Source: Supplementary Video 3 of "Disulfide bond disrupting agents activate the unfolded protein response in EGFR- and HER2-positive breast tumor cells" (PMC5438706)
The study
The authors test disulfide bond disrupting agents (DDAs), compounds such as RBF3 that break disulfide bonds, on breast cancer cell lines that overexpress EGFR or HER2, and also on non-cancer cells.

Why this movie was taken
Some HER2-targeted drugs have cardiac side effects, so RBF3 was tested on cardiomyocytes differentiated in culture from human induced pluripotent stem cells. Three videos were made after 24 hours of treatment: vehicle control, 5 µM RBF3 and 20 µM RBF3. From the file order this one is probably 20 µM RBF3, but no label in the frames confirms the dose. It is a single panel of transmitted-light microscopy of living cells, with no fluorescent marker; the colours do not report any molecule. It is a screen recording (the logo at lower left belongs to the recording software), and many of the 400 frames are repeats. Frame interval, real duration and scale are not given.

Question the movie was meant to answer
What do the cardiomyocytes look like after the treatment, and do they move; if so, where in the field, how often and how regularly?

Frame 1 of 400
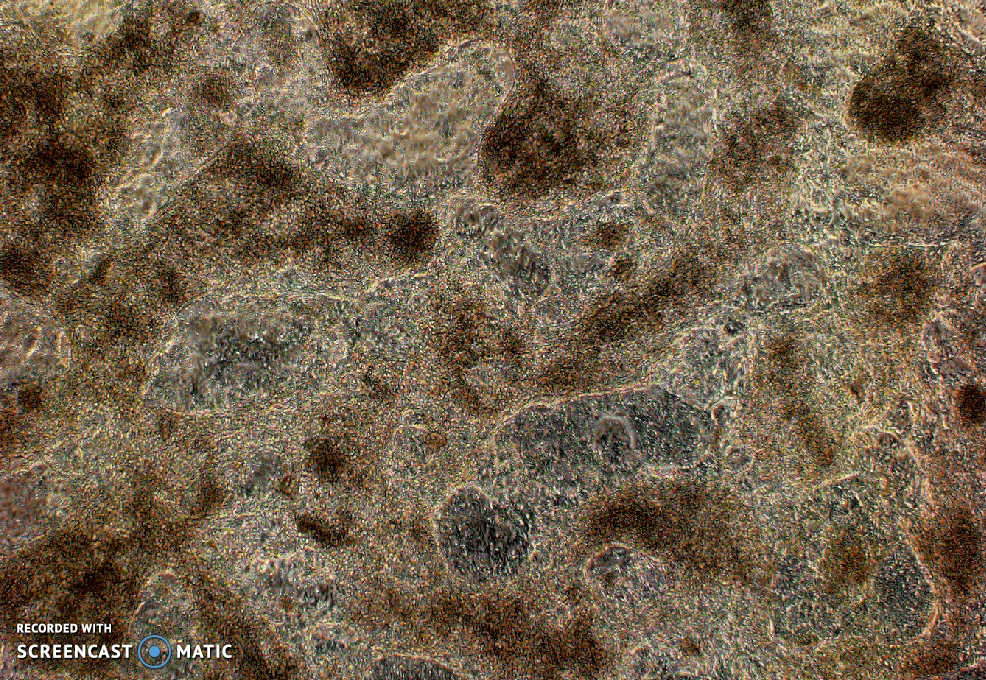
The culture is a sheet of human cardiomyocytes differentiated from induced pluripotent stem cells, filmed after about 24 hours of treatment, probably with 20 µM RBF3. Cells of this kind normally beat on their own: a spontaneous depolarization opens L-type calcium channels, the entering calcium triggers more release from the sarcoplasmic reticulum, and the myofibrils shorten, then relax as calcium is pumped away. Gap junctions pass the depolarization from cell to cell, so a connected sheet tends to contract together. HER2 matters here because it pairs with ERBB4 to carry neuregulin survival signals in heart muscle, and its extracellular domain is held in shape by many disulfide bonds, the kind of bond RBF3 breaks. Movement therefore tests whether excitation, calcium handling and contraction still work; it does not measure HER2 itself.

The cells still form a broad, attached tissue, with dense ridges and mounds, probably several cell layers that block the light, joined around thinner, smooth-edged areas. I see no wide bare gaps or extensive field of rounded, detached cells, which argues against wholesale loss of the culture, although the grainy image hides individual cell borders and sarcomeres. A single frame cannot show whether the tissue is beating.

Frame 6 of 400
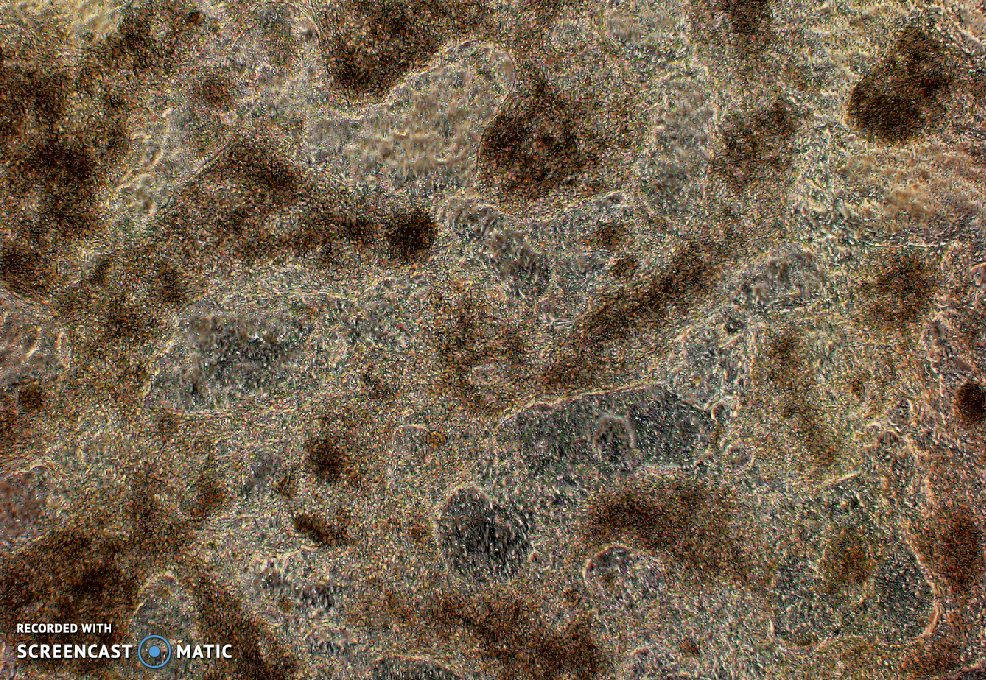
The cardiomyocytes are probably letting go rather than shortening: parts of the sheet ease toward a looser shape over these frames. The central mound grows steadily lighter, as tissue would if it were spreading and blocking less light, and the oblique ridge settles into a slightly denser outline. On the far side of the central mound from the ridge, the long dense band that ends in a compact clump slides back as well, so the movement is not confined to the centre. Neighbouring pieces move by different amounts and in different directions, which suits release within a connected, attached tissue better than a shift of the whole dish.

As calcium is cleared and cross-bridges detach, stretched neighbours and attachments would pull the tissue back like this. The early frames are repeats, so the apparent jump at frame 4 does not measure speed, and a small change in focus could contribute. No shortening is visible before it, so this is at most the end of one beat and says nothing yet about rhythm or rate.

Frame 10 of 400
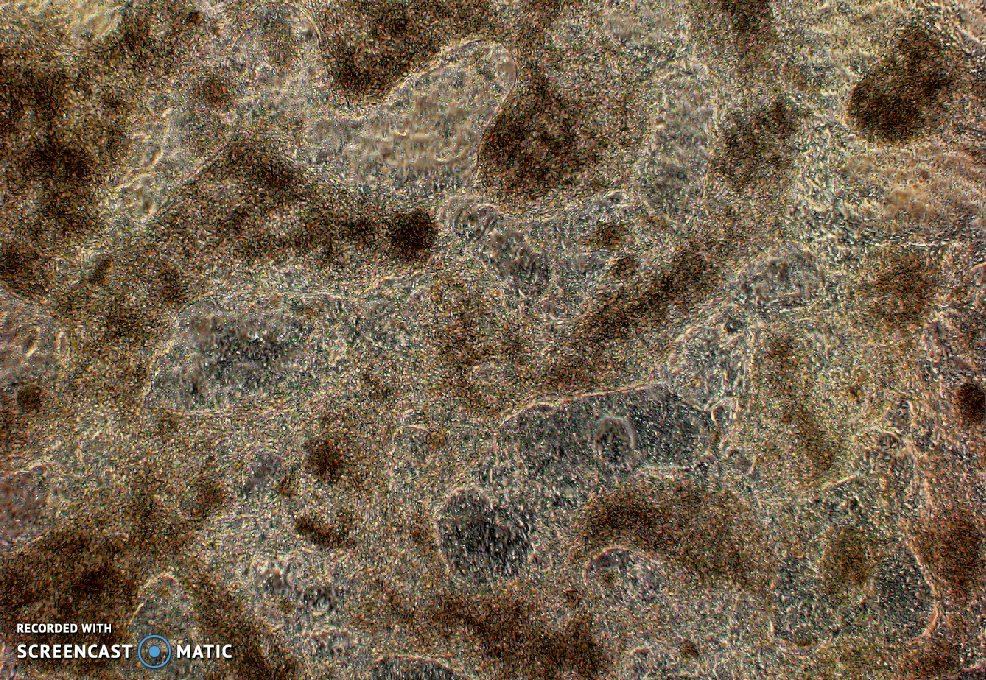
The cardiomyocytes now contract, most clearly in the strip of thick tissue flanking the far end of the large thin area. The strip keeps easing until frame 9, then moves sharply by frame 10, its lower half becoming denser and more compact. The dense tissue at the outer edge of the sheet, beyond the long band, pulls at nearly the same moment, so separate parts of the culture start a beat within a frame or two of each other.

The central mound does not follow: it goes on becoming lighter, so it is still releasing or being stretched by its neighbours. The dark mound at the opposite corner of the field has not yet moved. A denser, smaller strip fits shortening of its own myofibrils, triggered by calcium release, though it could partly be towed. Because frames repeat, the abruptness of the step does not measure contraction speed, and one onset gives no rhythm.

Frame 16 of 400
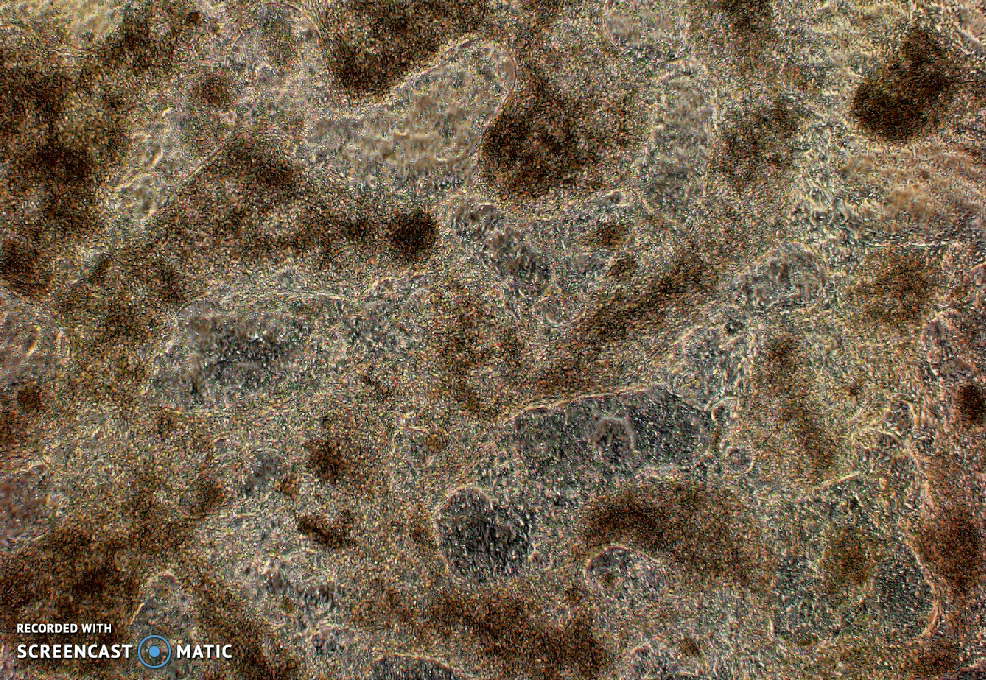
The contraction now involves more of the sheet, and not all of it at once. The dark mound at the corner of the field begins to shorten at about frame 12 and by frame 16 is darker and more compact, with its edge pulled inward. The long dense band and the compact clump at its end shift about 5 frames after the outer edge of the sheet did, and the near end of the large thin area is drawn away from the central mound. Meanwhile the strip, which pulled first, is already easing back, while the central mound stays light and the oblique ridge fades.

These movements differ in direction and timing from place to place, which a drifting dish could not produce. They fit force generated in several regions of a connected tissue, with some pieces shortening and others towed. The steady lag from outer edge to band could be electrical conduction or mechanical pull. The band and corner mound have not recoiled yet, so a complete beat is not established for them.

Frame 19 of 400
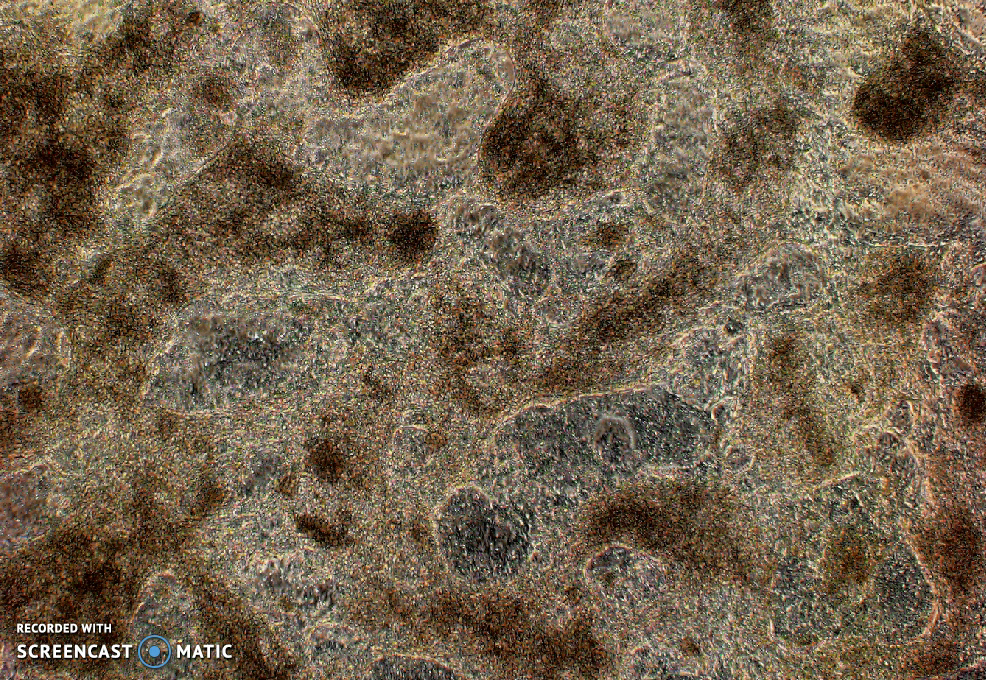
One part of the cardiomyocyte sheet relaxes while another starts to shorten. The strip beyond the large thin area has recoiled most of the way, and the near end of the thin area, drawn away at frame 16, extends back toward the central mound. That completes a pull and return for this tissue, the best evidence so far of a contraction cycle after treatment: calcium released, force made, calcium cleared.

At the same time the central mound becomes darker and more opaque in its middle and the oblique ridge begins to darken and shift. An opaque, compact mound is more likely shortening, so the mound appears to contract roughly 8 frames after the strip. The corner mound is still held in its darker, compact state.

The small clumps near the mound also move, but not in step with the strip or the corner, so the tissue is deforming locally rather than drifting. A lag like this could be slow electrical spread, or the mound being gathered by the strip's recoil. One cycle gives no rate or regularity.

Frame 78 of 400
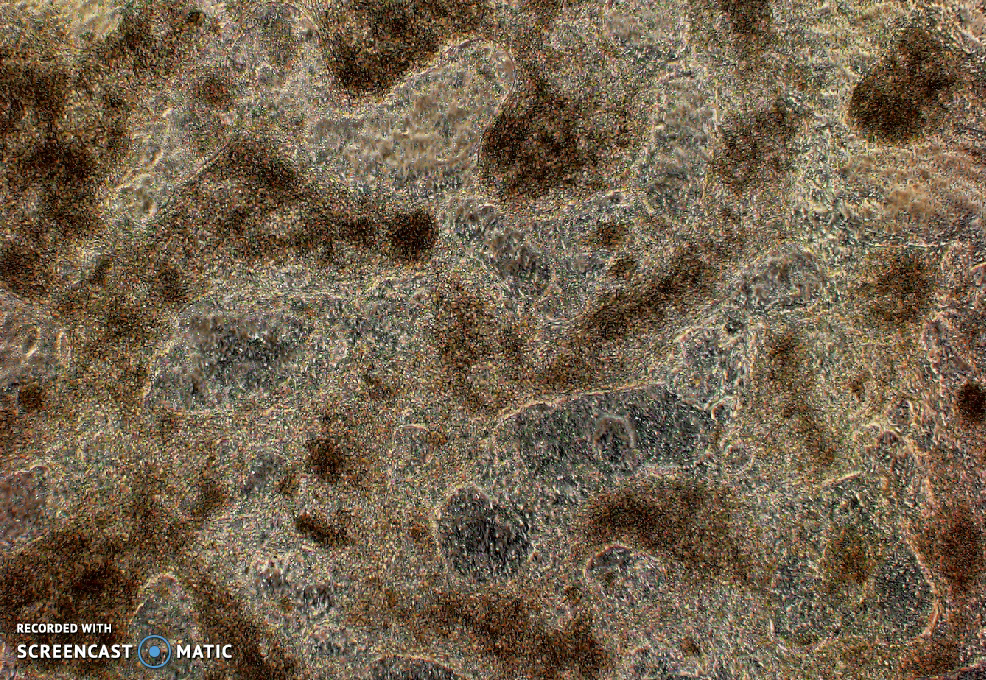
The cardiomyocytes are beating repeatedly, and different parts of the sheet keep different rhythms. The outer edge beside the long dense band pulls at about frames 26, 43, 61 and 78, every 17 or 18 frames, and the band follows each time 4 to 6 frames later. The strip beyond the large thin area contracts at about 29, 47 and 68, at first just behind the edge and then falling further behind. The dark corner mound is slower: it relaxes around 29, contracts from about 41 to 57, and starts again only at 78.

The near end of the thin area goes with the strip. It is extended at 59 to 61, begins to move at 64 to 66, is fully drawn away at about 69, and has returned by 78.

Recurring pull and return means excitation still leads to calcium release, shortening and re-uptake after treatment. The unequal rates suggest more than one pacemaker, or a drive that does not reach every region on every cycle. The even spacing at the edge also shows that repeated frames distort the timing little. The tissue's layout is unchanged, with no new gaps or obvious detachment.

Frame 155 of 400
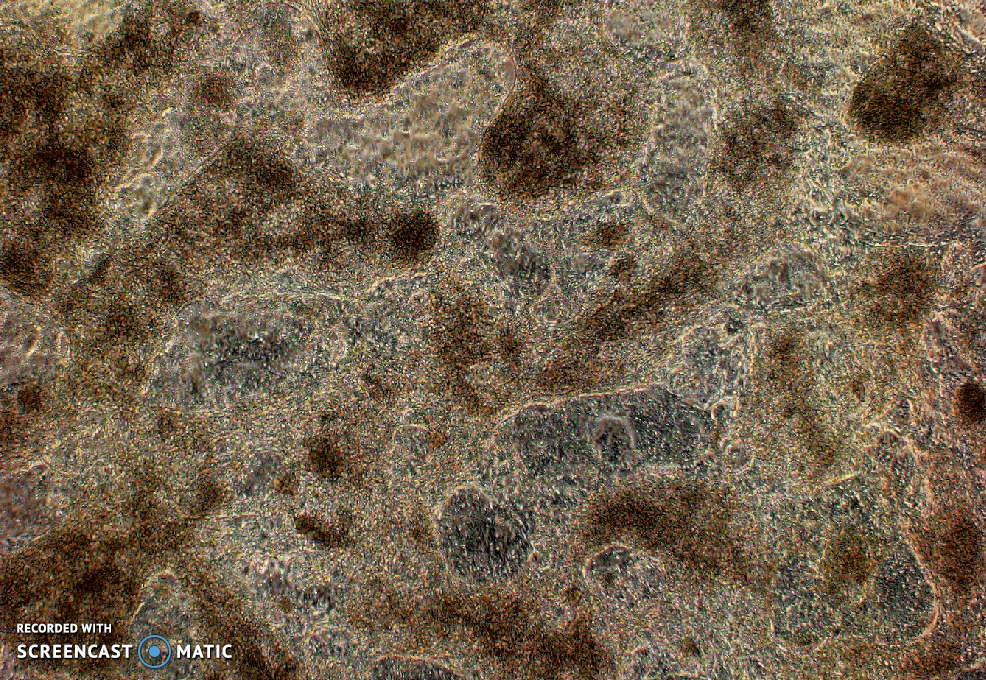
The cardiomyocytes keep beating, but the two sides of the sheet come apart in rhythm. The outer edge still pulls every 16 to 18 frames (about 95, 111, 129, 146). The strip beyond the thin area contracts at only about 89, 112 and 139, so its beats fall further behind the edge and the gap between them stretches to 27 frames. The corner mound has its own slower interval, contracting at about 79, 116 and 155. A drive from the edge that reaches the strip late and sometimes not at all could do this, and so could a separate, slower pacemaker.

The centre beats more strongly than before: from about frame 133 the mound darkens more deeply at each beat. It is opaque at 133 to 138, clears by 142 while the ridge darkens, holds to 150, and is opaque again by 153 to 155 as the ridge fades. The brief opaque state is probably shortening and the lighter one rest. Its onsets, near 112, 133 and 151, are 18 to 21 frames apart.

Mounds, ridge and thin areas keep their layout, with no new gaps, rounding or detachment, so the contractions are not tearing the sheet from the dish.

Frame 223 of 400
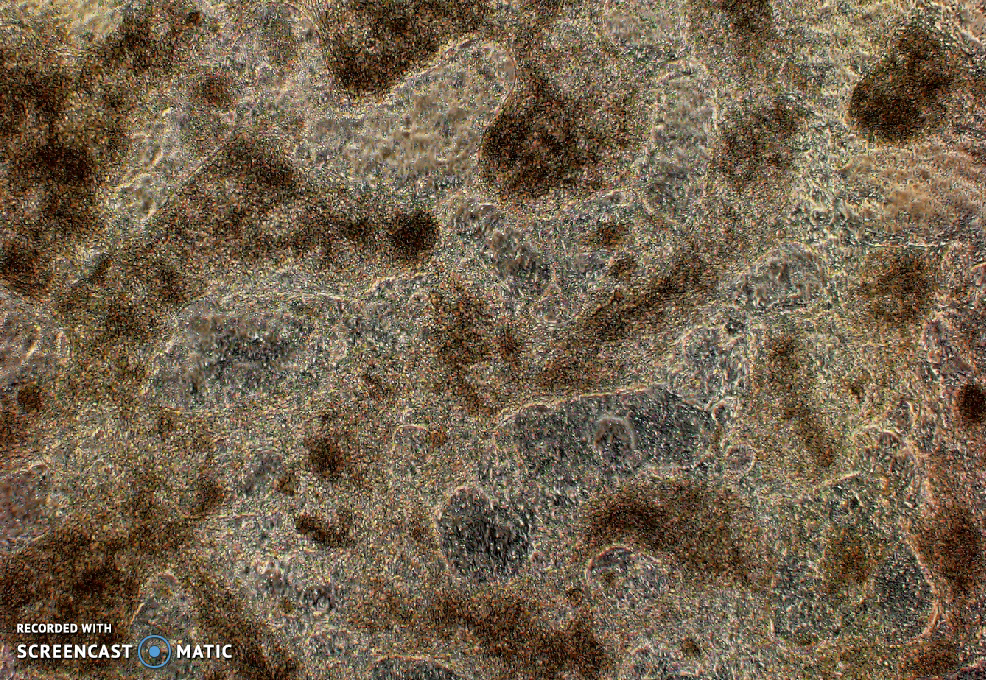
The central cardiomyocytes now skip a beat. The mound contracts at about frame 151, stays light and relaxed for some 30 frames, and then contracts at about 181, 202 and 220. The outer edge does not pause: it pulls at about 164, 181, 198 and 216. The mound therefore answers three of these four edge beats, and in this group it starts nearly with the edge and then slips about 4 frames behind. The strip leaves a similar gap, with beats at about 161, 193 and 215.

Grouped beats with a growing delay and then a missed one resemble Wenckebach periodicity, known from the heart's conduction system as group beating (PMC11604727). Here it could mean that excitation crosses poorly coupled tissue, or that two pacemakers interact weakly. No voltage or calcium is recorded, so this is inference from movement.

The pause also settles the phases: the tissue waits with the mound light and the ridge mostly dark, so light is probably rest and opaque is shortening, as at 204 to 206 and 221 to 223. The corner mound beats on at its own pace, at about 156 and 193. Strokes at the edge, strip and corner keep much the same size, and no gaps or rounding appear.

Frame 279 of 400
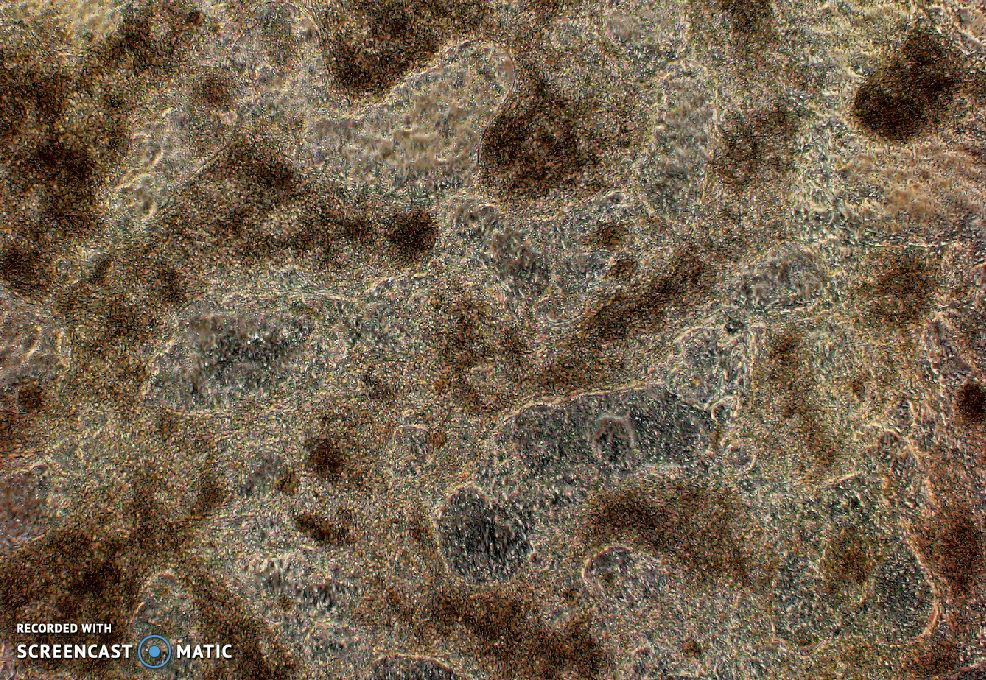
The missed beat returns, so the uneven rhythm of the centre is a repeating pattern. The central mound rests from its contraction near frame 220 until about 250, then contracts again at 268. The outer edge pulls on time at about 234, 250 and 268, and the mound makes no contraction for the beat at 234, which comes exactly four edge beats after the one it missed near 164. Three responses to every four edge beats is what partial conduction block, or a stable locking between two weakly coupled pacemakers, would give.

The 18 or 19 frames from 260 to 279 are therefore the short interval inside a group, not a fixed cycle. Within it the mound is light to about 267 and opaque from about 269 to 277.

The strip contracts at about 236 and 266, a 30-frame gap like the mound's. Its beat at 266 comes just before the mound's at 268, but 16 frames after the mound's at 250. It may lead the centre, or it may be the late response to the mound's previous beat. The corner mound contracts from about 235 and 272. The layout is unchanged, with no new gaps or obvious detachment.

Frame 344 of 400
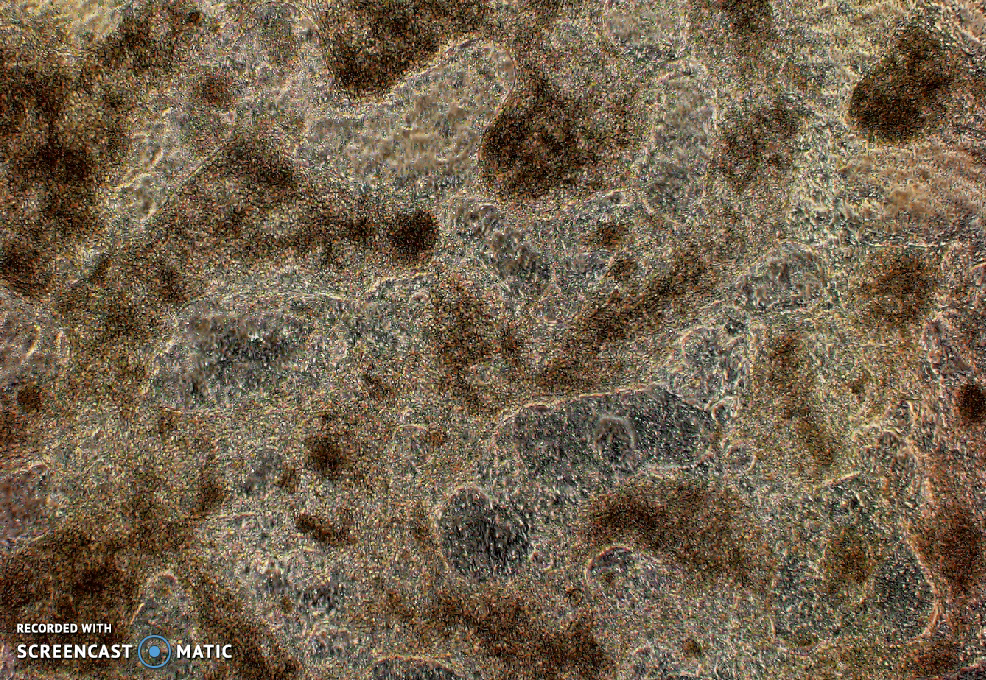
The cardiomyocytes repeat the same grouped rhythm. The outer edge pulls at about frames 286, 303, 320 and 337, while the central mound contracts at 288, 320 and 339, missing the beat at 303, again four edge beats after the last one missed. After the 32-frame rest the mound starts with the edge at 320 and about 2 frames behind it at 337. Frame 344 resembles frame 325 because both fall early in a contraction of this group.

The strip contracts at about 286, 307 and 334. The ridge darkens and the mound lightens by about 330, the strip becomes denser by 335 to 337, and the ridge fades and the mound turns opaque by 342. That order alone suggests the strip leads by 5 frames. Pairing each strip beat with the mound beat before it gives delays of about 19 frames for 307 and 14 for 334, near a whole edge cycle, so order cannot say which region drives the other.

The corner mound contracts once, from about 309 to 326, without any fixed relation to the edge or the strip, which favours its own pacemaker. Calcium cycling and contraction persist in every region, and the tissue shows no new gaps or detachment.

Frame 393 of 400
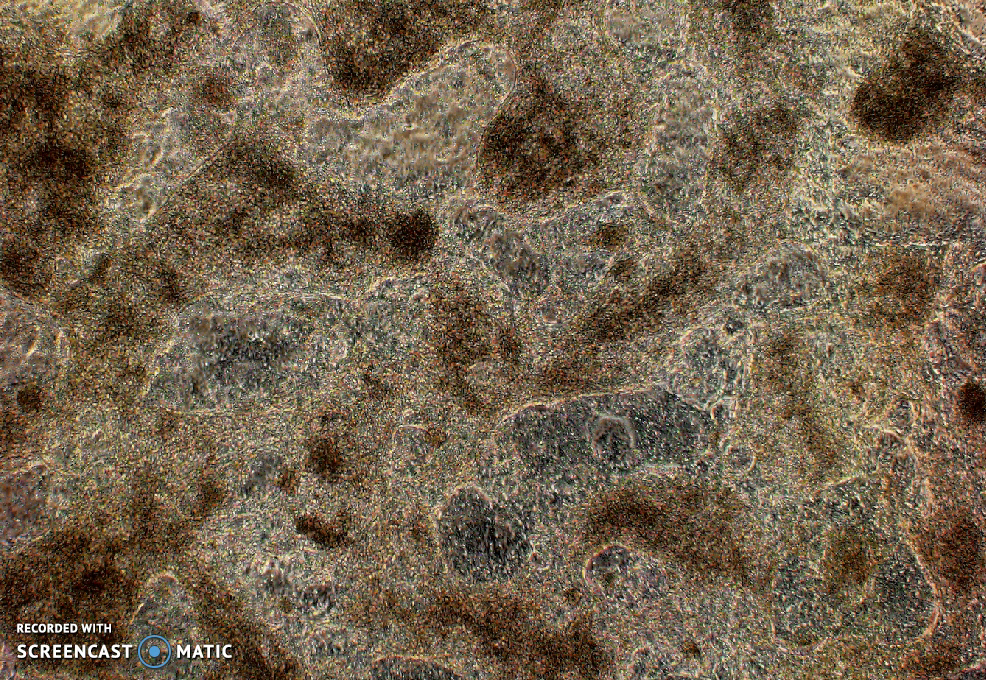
The cardiomyocytes are still contracting near the end of the recording, and the slow stretch seen here is another skipped beat in the centre. The outer edge pulls at about frames 355, 371 and 389, as evenly as at the start, while the central mound contracts at 359 and then not until 389. It is pale at 374, with the ridge dense, and stays pale through the edge beat at 371; the ridge then fades gradually before the mound turns clearly opaque by 391 to 393. Since the edge keeps time throughout, repeated frames cannot account for the long wait.

The strip contracts at about 354 and 374 and is still compact at 379 to 381. It thus moves during the mound's rest, so some of the ridge's slow change is probably passive pulling. The corner mound contracts from about 349 and again from 380, after a shorter interval than usual.

The layout is unchanged, with no new gaps or detachment. Contraction persists after treatment in every region, but the regions do not share one rhythm; whether RBF3 contributes to that cannot be read from this field alone.

